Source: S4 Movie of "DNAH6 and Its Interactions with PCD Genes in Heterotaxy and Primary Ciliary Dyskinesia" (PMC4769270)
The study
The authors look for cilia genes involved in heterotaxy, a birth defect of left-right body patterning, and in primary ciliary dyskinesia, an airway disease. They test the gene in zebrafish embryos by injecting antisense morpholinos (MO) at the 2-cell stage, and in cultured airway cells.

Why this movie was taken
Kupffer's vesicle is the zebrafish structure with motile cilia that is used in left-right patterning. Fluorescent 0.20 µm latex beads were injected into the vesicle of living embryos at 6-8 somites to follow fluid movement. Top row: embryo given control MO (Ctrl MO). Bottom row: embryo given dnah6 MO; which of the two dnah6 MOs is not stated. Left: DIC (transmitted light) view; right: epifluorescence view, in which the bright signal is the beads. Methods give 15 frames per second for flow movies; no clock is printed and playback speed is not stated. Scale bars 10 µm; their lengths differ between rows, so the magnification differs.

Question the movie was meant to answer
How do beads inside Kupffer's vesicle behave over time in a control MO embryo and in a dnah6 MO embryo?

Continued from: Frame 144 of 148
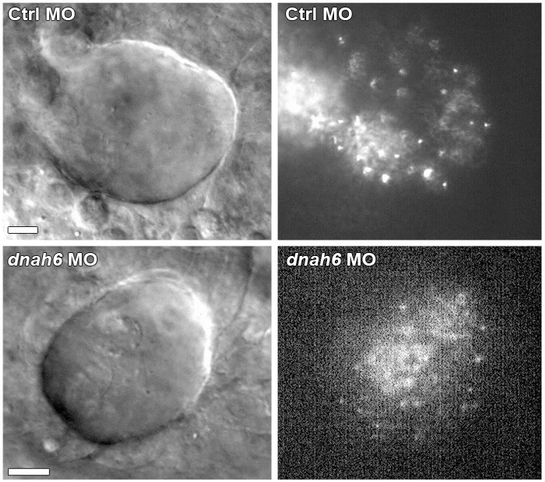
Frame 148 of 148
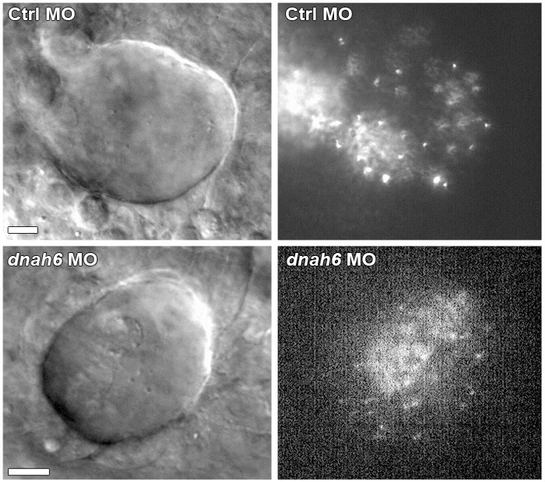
The control's cilia keep the vortex turning to the last frame. The bright cluster slides about 3.5 µm along the lower wall, roughly 13 µm/s if playback is real time, until it almost reaches the stuck bead. Two blurred beads emerge from the diffuse side-wall group and move outward and up, one by nearly 4 µm, while a bead nearer the axis drifts only about 2 µm, again fitting slower flow inside.

The morphant's side-wall bead rises less than 1 µm more and then pauses, while the one below it sinks about as far and other points stay within diffusive range.

Overall, the control has one sustained vortex. The morphant has no vesicle-wide circulation, but its fluid is not wholly still: beads along its lower and side walls creep in the control's sense at about 2 µm/s, while those by the upper wall drift more slowly the other way. The fixed haze is mostly immobile beads and says little about flow. Loss of Dnah6 probably weakens or disorders ciliary beating, but fewer or shorter cilia, or an embryo at an earlier stage, could look the same here, and faint beads and one embryo per condition limit the comparison.

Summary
Kupffer's vesicle is a closed epithelial sac. From other work, its tilted motile cilia rotate, powered by axonemal dyneins, and the resulting flow helps bias Nodal signalling to the left. Both embryos built a lumen. The cilia are not resolved here, so beads report their combined effect.

The 148 frames span about 10 s if playback is real time. The control's circulation is counterclockwise as viewed: coordinated by frame 8 (0.5 s), clearest by frame 33 (2.1 s), and still running at frame 148 (9.8 s). Beads move at roughly 10-20 µm/s near the lower and side walls and more slowly near the axis, in reach of the 9.8 ± 5.4 µm/s average reported for wild type at 7-8 somites (PMC5608511). By frame 42 (2.7 s), sinking interior beads show the return path. At frames 122-137 (8-9 s), one bead passes from the lower wall up the side wall. Some beads stay fixed, probably stuck to the epithelium.

Most of the morphant's haze keeps its fine pattern for many seconds, so it is probably immobile beads and cannot report flow. Its freer beads move only 1-4 µm per interval. Pooled over the movie, those near the lower and side walls creep in the control's sense at about 2 µm/s, while those near the upper wall drift about 1 µm/s the other way.

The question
Control beads circulate persistently in one counterclockwise vortex, as frames 33, 78 and 122-137 show best. Dnah6-morphant beads form no vesicle-wide vortex, but they do not only diffuse: weak, local streams remain, several times slower than the control's along the lower and side walls and opposed in sense between walls (frames 8, 42, 86, 106, 144). Single morphant steps are near-diffusive; the evidence is the direction they share.

The movie clearly answers that coordinated flow is present in this control, and shows weak, poorly organised flow in this morphant. It cannot show whether cilia are slow, uncoordinated, short, few or partly immobile, or establish specificity from one embryo per condition. A separate movie of the same study reports morphant cilia ranging from near-normal rotation to random rotation, back-and-forth motion and near-immobility, which would fit this pattern.

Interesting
1. The control vortex axis appears displaced toward the side wall (frames 42, 70), where flow is also fast. In wild type the vortex centre lies toward the anterior corner, where cilia are densest (PMC4980428), so that wall may be anterior; lumen shape is an alternative. Confidence is moderate, since only one focal plane is seen and orientation is not given. Test: track beads in three dimensions in oriented embryos, then stain cilia in the same vesicles.

2. Control beads sharpen or blur as they round the upper bend and wall (frames 56, 99), and neighbours differ in speed. The flow may carry fluid between dorsal and ventral layers, which could affect signal transport or wall forces. Confidence is low to moderate, because diffusion also changes depth. Test: fast volumetric imaging.

3. The morphant's lower and side walls keep a weak control-like drift while its upper wall opposes it. Some cilia may keep beating without aligning into one circuit, as might happen if Dnah6 loss is partial. A younger or delayed vesicle is an alternative, since wild-type flow is still weak at 5-6 somites (PMC5608511) and this lumen is smaller. Confidence is moderate for the drift and low for its cause. Test: high-speed imaging of individual cilia in the same vesicle, brighter beads, stage-matched embryos, both morpholinos, RNA rescue and a dnah6 mutant.

